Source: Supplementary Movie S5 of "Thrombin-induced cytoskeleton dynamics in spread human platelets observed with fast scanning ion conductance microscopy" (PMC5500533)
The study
The authors isolate platelets from the blood of healthy volunteers, let them spread on a culture dish, and use SICM, a non-contact scanning probe method, to record their surface topography over time with different activating agonists and inhibitors.

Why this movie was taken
It is part of a test of which cytoskeletal components and motor proteins matter for the morphology of spread platelets stimulated with thrombin (0.5 U/mL unless stated otherwise). Four panels, left to right, each show a different platelet: (a) blebbistatin 100 µM (myosin II), (b) Y-27632 50 µM (ROCK), (c) nocodazole 33 µM (microtubule polymerization), (d) ATA 10 µM (kinesin ATPase). There is no fluorescent marker; colour is height, 0 (dark blue) to 1.0 µm (white). Each panel has its own clock: about -5 to 13, -5 to 14, -7 to 20 and -7 to 20 min; zero is taken to be inhibitor addition, and a label names the drug. Images of 10 × 10 µm took about 17 s on average. Scale bar 2 µm.

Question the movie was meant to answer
Does each inhibitor change the shape or the movements of a thrombin-stimulated spread platelet, compared with before its addition?

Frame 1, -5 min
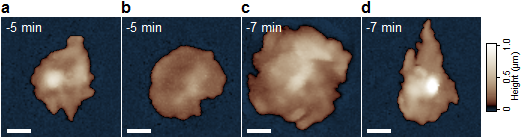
These four human platelets have already spread under thrombin and are still drug-free, so each serves as its own control. Platelets are anucleate. From other work, thrombin acts through PAR receptors to raise calcium and activate RhoA, ROCK and integrins. Arp2/3-driven actin assembly then pushes out a thin lamella, granules gather toward the centre, and the resting cell's marginal microtubule coil is compressed inward and fragments (PMC6678703).

The height maps show that organisation in varying degrees. Platelets a and d have a thin sheet, roughly 0.2–0.3 µm high, around an off-centre mound, about 0.75 µm high in a and at least 1 µm, the top of the scale, in d. Each mound is probably the compacted granule-rich body, or granulomere. Platelet b is flatter and rounder, mostly near 0.2 µm, with only a faint central rise and one notch in its margin. Platelet c is the most widely spread, almost 9 µm across, and carries broad ridges. One ridge ends in an abrupt step, either a steep fold or a ridge that moved during the line-by-line scan. Pointed extensions on a and d suggest local protrusion or edge left behind by retraction; one frame cannot separate these.

The drugs will test whether myosin II, ROCK, microtubules or kinesin sustain these shapes and any movement. With one cell per drug, their different starting shapes matter.

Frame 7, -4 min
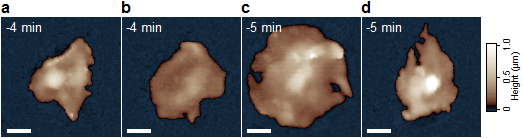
Before any drug arrives, all four platelets are rebuilding their margins within about a minute, while the central mounds of a and d barely move. Thrombin has therefore left a lively actin edge around a steadier, probably granule-rich centre.

Platelet d loses its flank between the tail and the body, leaving a bay that new lamella then fills between successive scans. Its lower edge meanwhile draws inward, briefly carrying a raised rim. Platelet a's upper flank also hollows and thickens at its border, sharpening the neighbouring points, which now look at least partly left behind by retraction. Such rims are probably ruffles, with membrane and actin folding up where adhesion is lost. Platelet c's ridge narrows, swings and reaches the margin, supporting real movement over a fixed fold, and a gap in its sheet becomes almost enclosed. Platelet b changes least, pushing out small tips.

Probably Arp2/3-driven assembly alternates with actomyosin pulling, though height alone cannot identify the motors. Any drug effect must exceed this baseline.

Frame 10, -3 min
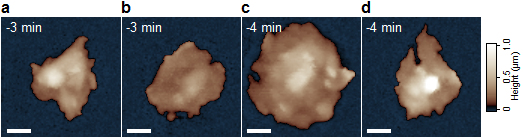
Still drug-free, the platelets continue to fold and refill their margins, and one patch of edge can pass through a whole cycle in under a minute. In platelet c, the marginal thickening shifts along the edge as a soft lobe swells over the gap. The lobe first lies beside a deep groove, then merges into the sheet, leaving two bumps and a raised point. Lamella has probably folded over or grown across the gap, though height maps cannot show whether the underside re-adhered.

Platelet a's rim thickens, reaches inward to the central mound, then flattens as thin sheet and a new tip reappear outside it. This fits a ruffle drawn inward, probably by actin flow and myosin II, followed by renewed assembly. Platelet b is livelier than before: it fills its lower notch while withdrawing its upper-left margin. Platelet d's cleft briefly closes at its mouth and reopens, so bridging can fail, while its opposite flank advances to a point.

The mounds of a and d still hold their place.

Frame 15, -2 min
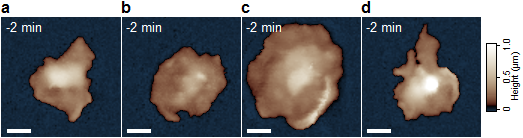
The drug-free platelets now show the full ruffle cycle, most clearly in c. Its pointed margin rounds into a lobe and joins the sheet as the older bumps fade. A long raised rim then builds along the same flank within about one scan, and by the next it sits roughly half a micrometre inside a margin that has mostly held, with thin sheet outside. That suggests lamella lifting, folding back and riding inward, probably on actin flow with myosin pulling, while assembly maintains the edge.

Platelet c's centre is also reorganising: its long oblique ridge shortens into a rounder mound, still only about 0.7 µm high, so central material gathers before any drug.

Platelet b folds at lower height: a thin rim forms on its upper flank, moves inward and vanishes, while a neighbouring flank hollows to a point and refills, leaving the cell rounder. Platelet d loses sheet beside its cleft, leaving short projections probably held by residual adhesions, as its opposite flank swells with a raised rim.

Only d's mound still holds its shape; a's has broadened across the cell, so the centre is less fixed than I said.

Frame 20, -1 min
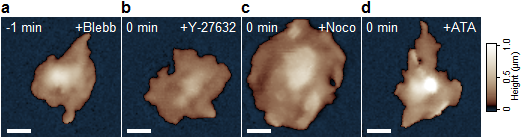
The drugs arrive only at the end of this interval, so these rearrangements are essentially the last of the thrombin-only baseline. In platelet c, the long ruffle shortens and steepens to roughly 1 µm as the edge beside it withdraws, then sinks within a scan or two into a low mound while thin sheet regrows outside. My "riding inward" was too simple: the ridge moved inward only briefly, and the margin then retracted to meet it. Folded membrane and actin probably compacted, then relaxed or disassembled. Nearby, a notch opens and a lobe arches across it, leaving a small hole; platelet d's side arm likewise joins its tail around a gap. Lamella can therefore close over unadhered ground.

Platelet b turns angular, with a deep notch that opened before the Y-27632 label, so ROCK inhibition need not explain it. Platelet a briefly bristles with points, keeping a knobbed tail, perhaps held by residual adhesion. Platelet d's mound stays put. No drug effect can yet be claimed.

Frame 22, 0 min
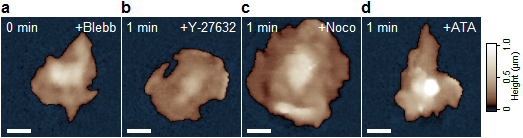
In their first minute or so with drug, all four platelets keep remodelling their edges as before, so no inhibitor has visibly stopped the actin machinery. Nocodazole-treated c shows this best: its marginal hole shrinks to a shallow pit and fills, the old mound fades, and a serrated rim at another edge becomes, within about one scan, a ridge several micrometres long, with thin sheet outside. Ruffling therefore starts without an obvious need for new microtubule growth, though existing microtubules may not yet have depolymerized.

Platelet b loses its points and rounds as its notch narrows to a slit beside a curved arm. Lower ROCK-driven tension could cause this, but b also rounded before Y-27632. Platelet a hollows and refills its lower flank and still grows a side spike, with blebbistatin only just added. Platelet d's cleft reopens, then fills, while its lower edge withdraws raggedly; its tall mound stays put under ATA.

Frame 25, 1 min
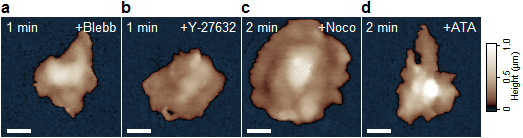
Within their first two minutes of drug, the platelets still fold and close their lamellae, so early ROCK inhibition has not abolished either process. Platelet b shows both: its curved arm meets the opposite lip of the notch, enclosing a hole that shrinks and fills within a few scans. Meanwhile a raised rim forms on the far shoulder, broadens inward as the largest fold b has yet made and sinks into a low mound. A lower projection then encloses a second small hole. Actin assembly probably drives this closure, with residual actomyosin tension possibly helping; Y-27632 may not yet have acted fully.

Nocodazole-treated c breaks down its long ridge as quickly as it built it, leaving a short fold farther in and then a soft mound, so the full ruffle cycle continues. Its central mound changes too: after staying near 0.7 µm throughout the drug-free period, its peak sharpens above 0.8 µm within about a minute. Stronger central contraction is possible, since nocodazole activates RhoA in T cells (PMC2808253), but one cell cannot show the cause.

Platelet a loses its side spike and its tail widens into a wedge, too slight a change to credit to blebbistatin. Under ATA, d thrusts out and withdraws a flank point while its cleft reopens beside the tail; its mound persists.

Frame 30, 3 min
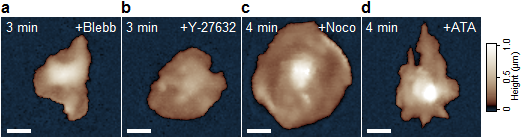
Two to four minutes into treatment, all four platelets still remodel their edges, and nocodazole has not stopped c from building ruffles. A steep rim rises along one edge of c within about a scan, stays near the margin and shifts along it for several more, then lowers and broadens inside regrown thin sheet. Meanwhile another long rim forms on the opposite shoulder. Actin assembly and folding probably suffice here, though microtubule loss is not shown. Platelet c's central mound stays in place but keeps growing taller and more compact, its peak passing 0.9 µm, while a small ridge sharpens beside it. Material is therefore still gathering at the centre, with or without microtubules.

Platelet b opens its small hole into a notch, cuts and refills a deep bay within a scan or two, and ends smoother. Reduced ROCK-driven tension is possible, but b rounded similarly before drug. In blebbistatin, a's lower flank withdraws, leaving a thickened foot, so edge retraction persists; residual myosin II activity or simple loss of adhesion could explain it. Under ATA, d's mound briefly sends a bright ridge toward one flank and its margin becomes spiky, perhaps from retraction between adhesions, while the mound itself stays fixed.

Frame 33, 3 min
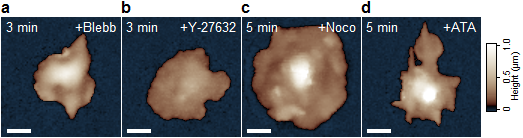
Nocodazole-treated c now completes two ruffle cycles at once, about four to five minutes into drug, so fast folding and flattening evidently tolerate this exposure. The long shoulder rim thickens as its margin draws in, then sinks to faint bumps inside a low edge. On the lower flank, a second rim shortens into a knob near 1 µm high as the edge beside it withdraws, and within about one scan spreads into a low mound. Lamellar membrane and actin probably compact and then relax. The small ridge beside the central mound fades, while the mound itself keeps rising and now nears the 1 µm top of the scale, so the centre accumulates height as marginal folds come and go.

In blebbistatin, a's foot collapses, leaving a side spike that withdraws as the flank refills; retraction and regrowth both persist. Platelet b opens and closes a flank notch and loses surface relief, but it was always flat, so this is weak evidence for lower ROCK-driven tension. Under ATA, d's arm bridges its cleft, leaving a small hole, and a new side point extends around an unmoved mound.

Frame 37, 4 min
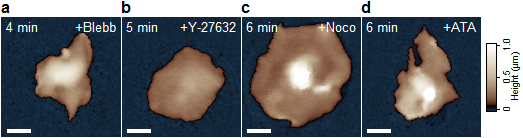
Nocodazole-treated c now carries a ruffle from its margin almost to the centre, so inward transport survives about six minutes in this drug. A rim rises on one flank within a scan and lengthens into a curved ridge. It then travels nearly 2 µm inward over about three scans, ending as a short ridge beside the central mound. The outer edge notches briefly beside it, then refills. Retrograde actin flow probably carries the fold, with myosin II perhaps pulling; this goes further than the brief inward shift I described before drug.

Under ATA, d does something similar: lower rims thicken and a ridge comes to abut the unmoved mound. Lamella also fills between its spikes and widens its tail, while the bridged hole reopens into a cleft.

In Y-27632, b fills the bays around its lobe, shows only a slight, short-lived rim, and becomes smoother. Blebbistatin-treated a changes least: its upper spike broadens and small points come and go, but no large ruffle forms. Both trends need to persist before the drugs can be credited.

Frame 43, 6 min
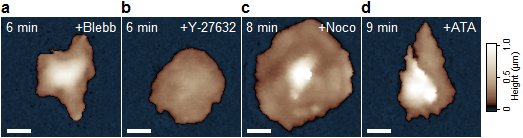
Under ATA, platelet d reorganises more than at any earlier point: the low sheet on one side of its mound swells into a broad dome near 1 µm high. An abrupt step shows the rise starting mid-scan; within about one more scan the dome is formed, and it then persists for about two minutes. The footprint hardly changes while the volume under the surface rises by about a tenth, so lamella has probably folded over the body, enclosing space beneath it, though local swelling or gathering of contents is possible. Steep or overhanging folds would explain the jagged border with the thin sheet. The old peak stays at the dome's edge, so calling the mound unchanged no longer suffices. A kinesin link is possible, but one event cannot establish it.

In nocodazole, c's inner ridge fades without visibly joining the mound, while a new marginal rim rises, breaks into knobs and sinks. In blebbistatin, a raises no large ruffle, but its two-part central plateau draws together into one peak near 0.9 µm, so gathering at the centre continues. Platelet b (Y-27632) also raises no large fold, yet it is now only as flat and quiet as in its first drug-free minutes, so its calm is no evidence of ROCK inhibition.

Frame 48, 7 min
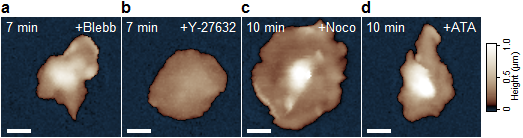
Blebbistatin-treated a now lifts a substantial fold: roughly seven minutes into drug its upper arm rounds into a lobe, and over the last two scans a raised rim and knob form along that lobe. Ruffling in a was therefore quiet, not abolished; residual myosin II activity or actin assembly alone could raise this rim. Y-27632-treated b stays calm, rounding and shedding its teeth while raising only slight, brief edge thickenings, much as it did when first recorded without drug.

In nocodazole, c raises a rim several micrometres long within one scan. The rim breaks up as its margin withdraws, sinks by the next scan, and leaves points between which sheet regrows, probably at residual adhesions. A notch on the opposite flank also fills, while the central mound extends a tapering ridge outward, so central relief is being reshaped too.

Under ATA, d broadens a side point into a lobe, then fills the notch beside it. Its cleft narrows to a hole and closes. The dome persists but becomes more compact, so ATA has not frozen either region.

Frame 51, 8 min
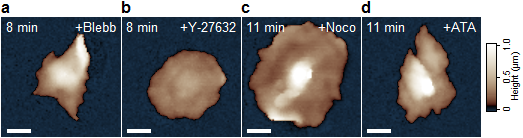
Blebbistatin-treated a now carries its fold through to compaction: a steep rim encircles the lobe, the margin withdraws beneath it over the next scans, and the lobe collapses into a ridge near 1 µm high as the cell loses about a tenth of its footprint. About eight minutes of myosin II inhibitor therefore has not abolished ruffling or retraction; residual motor activity, or actin turnover with lost adhesion, could drive it.

In nocodazole, c's tapering ridge pinches into a knob as a marginal rim rises and its edge draws in. The knob broadens against the rim; then sheet regrows on one side, the rim heightens farther along, and a low tongue reconnects mound and flank. Marginal folds and central relief can thus meet, probably through shared actin or membrane. The rim's straight edge suggests movement mid-scan.

Platelet b raises low bumps and hollows its flanks, then rounds and flattens within about a scan, so folding under Y-27632 continues at about the same low height it had before drug. Under ATA, d reopens its cleft, then narrows it as the dome tapers alongside.

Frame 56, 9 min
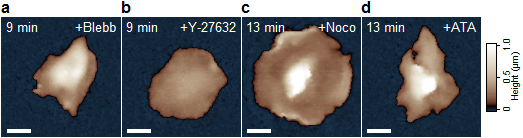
Nocodazole-treated c now gathers its inner ridge into the central mound, about 11–13 minutes into drug. The tongue first loses its contact with the flank, then shortens to a knob at the mound's end and merges, leaving one elongated mound by the third scan. Folded membrane and actin can therefore be drawn inward and join central material, as I had not seen at 6 min; retrograde flow probably drives this without needing new microtubules. The marginal rim sinks within a scan. A cleft then opens there and refills, while opposite points give way to a rounded edge with a low swelling inside.

In blebbistatin, a does something similar: its compacted ridge lowers and blends into the body as thin sheet regrows alongside, but the central mound is left larger and shifted toward the old lobe, so part of the fold was probably retained. Drawing material inward thus still occurs in a cell given a myosin II inhibitor.

Under ATA, d's dome proves reversible: its upper taper flattens to lamella while a compact peak remains, weakening any case for a lasting kinesin effect. Its cleft seals, reopens and narrows to a hole. Platelet b raises one small shoulder rim that fades within a scan.

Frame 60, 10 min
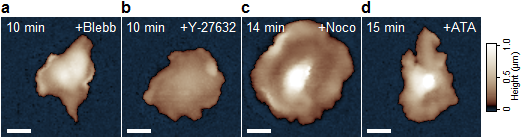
Under nocodazole, c's centre and margin reconnect about 13–14 minutes into drug, so the merging I described at 9 min was not a lasting, one-way step. Within one scan its margin draws in under a steep rim several micrometres long, and the mound extends a taper to meet it. The rim then sinks to a broad swelling and a knob. The knob spreads into a tongue toward the mound as a short ridge steepens beside it, and by the last scan both are low relief inside regrown sheet. The mound is left shorter and rounder. Actin flow probably couples the two regions, with new microtubules apparently unnecessary.

Y-27632-treated b extends a side point, then withdraws it under a distinct shoulder rim that sinks to a bump within a scan, while its lower edge turns scalloped. Folding is thus brief, not abolished.

In blebbistatin, a hollows both lower flanks, leaving a tail, and raises a thin rim on one side. Under ATA, d's cleft closes, then partly reopens as lamella fills its lower flank; its peak persists.

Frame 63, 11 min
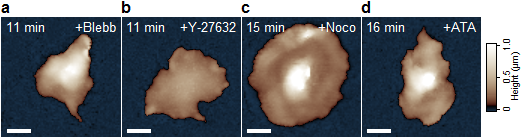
Under Y-27632, b now retracts its edge into points about 11 minutes into drug, so the smoothing I described earlier is not a lasting effect of ROCK inhibition. Its shoulder bump fades within a scan. A lower flank then hollows, a hooked arm forms beside the notch, and the notch opens into a bay with a pointed tail. No tall rim accompanies this, so b can withdraw lamella while barely folding it, probably through lost adhesion or residual tension.

In nocodazole, c's two marginal rims sink to soft swellings within a scan. New sheet spreads outside the upper one, part of which then steepens into a knob, while a lower point is absorbed into a smooth edge. The central mound stays put.

In blebbistatin, a's flank rim knots and blends into the body, then its upper arm lifts a rim and draws in. Its tail thins, with isolated specks beyond the tip, perhaps a thread still adhering.

Under ATA, d largely fills its cleft, while a flank rim rises and sinks.

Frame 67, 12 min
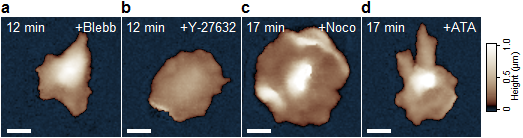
Platelet d, about 17 minutes into ATA, abruptly withdraws the sheet flanking its tail, so kinesin-directed inhibition has not stopped fast retraction. Its outline holds for two scans. A cleft then opens and within about one more scan reaches the mound, leaving two finger-like arms, probably residual adhesions outlasting the lamella between them. The lower body widens meanwhile, and the mound stays.

In nocodazole, c rebuilds ruffles on two fronts. The upper knob gives way to a rim that extends along the shoulder and ends as a long ridge inside thin sheet. On the lower flank a slender rim sinks to a swelling, a second rises as the margin draws in, and within a scan a broad knob near 1 µm stands there. The mound is unaffected.

Y-27632-treated b reverses its retraction: the bay fills over about three scans and the cell rounds, then lifts a short, steep rim. Retraction there was as transient as the smoothing. In blebbistatin, a's thin tail thickens into a blunt lobe, so regrowth continues.

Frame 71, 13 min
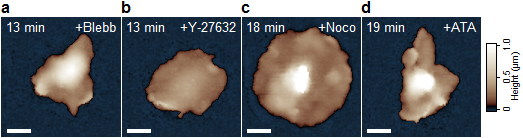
Under ATA, d folds its side arm back into the cell about 18–19 minutes into drug, so the arm was not simply a fixed remnant held by residual adhesions, as I suggested at 12 min. The arm narrows, bridges to the tail around a hole, then arches and collapses within about a scan into a rounded knob over the closed gap. On the opposite flank, lamella swells into a lobe. A rim beside it lengthens along the lower edge as that edge draws in, then partly compacts into a knob. Actin assembly and contraction probably work side by side here, while the mound holds.

In nocodazole, c's lower knob spreads to the mound within one scan and stays joined to it as a broad, raised shelf, so marginal material has again been drawn toward the centre. The upper fold sinks, and regrown sheet leaves the outline rounder.

Y-27632-treated b builds its tallest rim so far, about 0.8 µm for two scans, higher than anything it raised before drug, then loses it and raises a thinner one. After about 13 minutes of ROCK inhibitor, strong folding is therefore still possible. In blebbistatin, a raises a small flank knob, pushes that corner outward and sharpens its tail.

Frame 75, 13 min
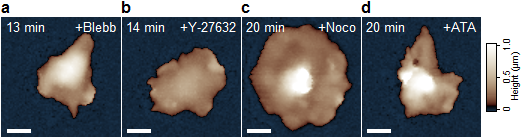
Platelet d, about 20 minutes into ATA, shows that a closed gap can remain a weak seam. Its knob flattens within a scan, then a hole and next a row of holes open beneath where it lay, so my "closed gap" at 13 min was covered rather than stably sealed. By the last scan, most of the seam refills to a shallow pit, and a new knob near 1 µm high rises beside the mound, probably folded lamella. The opposite flank extends a lobe and fills the bay below it.

In nocodazole, c raises and thickens a rim as its margin draws in, then loses it within a scan as sheet regrows from points. Its shelf slowly lowers into the mound, which ends broader and rounder. Y-27632-treated b again steepens a rim, to nearly 0.8 µm, flattens it, then withdraws its upper flank into scallops.

Platelet a barely changes, then stays identical, apparently because its recording ended rather than because blebbistatin froze it. Until then its edge was still turning over, but about a third more slowly than before drug, after allowing for its shorter perimeter; b, c and d show no such lasting slowing. Across these single cells, no inhibitor stops remodelling, and blebbistatin may have slowed it.

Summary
Platelets spread under thrombin keep remodelling without a nucleus. A thin lamella, roughly 0.2–0.3 µm high and probably driven by actin, extends, folds, withdraws and refills around thicker, probably granule-rich central material. All four cells did this before drug (-7 to 0 min), completing local cycles in about a minute. Rims rose within one or two scans (about 15 s in a and b, 22 s in c and d), sometimes compacted to about 1 µm, then sank as sheet regrew.

After drug, the cycles continued. Blebbistatin-treated a compacted a lobe into a ridge at about 8 min, which blended into a larger central dome. Y-27632-treated b smoothed (4–9 min), then scalloped and raised its tallest rims, about 0.8 µm, at 13–14 min. Nocodazole-treated c ruffled to 20 min; its central peak, near 0.7 µm throughout the drug-free period, rose above 0.8 µm within about a minute of the label and reached 1 µm by about 5 min. Marginal folds joined this mound at about 11–13 and 17 min. ATA-treated d formed a reversible dome after about 6 min, lost sheet beside its tail at about 17 min and folded its arm back by 19 min. Footprints stayed within a few per cent in b, c and d; a lost about 10%.

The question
Partly answered. No inhibitor abolished edge movement or collapsed the spread shape. The area gained and lost per scan stayed at 1.9–4.6 µm² on average late in each recording, whereas in the same study's cytochalasin D and EHNA recordings it fell from about 3.6–3.8 to 0.5–0.7 µm², so an arrest would have been seen.

Two partial changes are candidates. Platelet a's edge turnover fell by about a third (-5 to 0 versus 6–13 min), as partial loss of myosin II activity might do; other work found spread area unaffected by up to 100 µM blebbistatin (PMC10877441). Platelet c's centre heightened from the start of nocodazole. Nocodazole activates RhoA in T cells (PMC2808253), so extra contraction is plausible. But in the study's thrombin-only recording the centre also heaped up, from about 0.45 to 0.85 µm over tens of minutes, and the footprint shrank, so the slow central growth in a and c needs no drug; only c's timing is suggestive. Platelet b shows no lasting effect: its calm phase matched its first drug-free minutes and its tallest rims came late. In d, the dome reversed. With one cell per drug, no vehicle control and no proof of target inhibition, none of this is firm.

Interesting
First, platelet d's cleft beside its tail repeatedly opened, bridged and reopened, including holes beneath a flattened knob at about 20 min. Lamella may cover a poorly adherent seam without re-adhering. The recurrence is clear; the adhesion explanation is tentative. Simultaneous SICM and interference reflection or integrin imaging would test it.

Second, marginal folds fed the centre: in c they travelled inward (about 6 min) and twice joined the mound, and in a the compacted lobe left a larger dome. Ruffles may return membrane and actin to the centre without new microtubules. I am fairly sure of the movement, unsure of the cargo. Labelled actin, membrane and granules, with tubulin imaging to confirm depolymerization, would test this.

Third, c's peak sharpened within about a minute of nocodazole while its edge stayed lively. Central gathering and edge ruffling may be controlled separately, with microtubules resisting the former. This is a guess from one cell. Many cells, a vehicle control, and nocodazole with and without a ROCK inhibitor would test it.

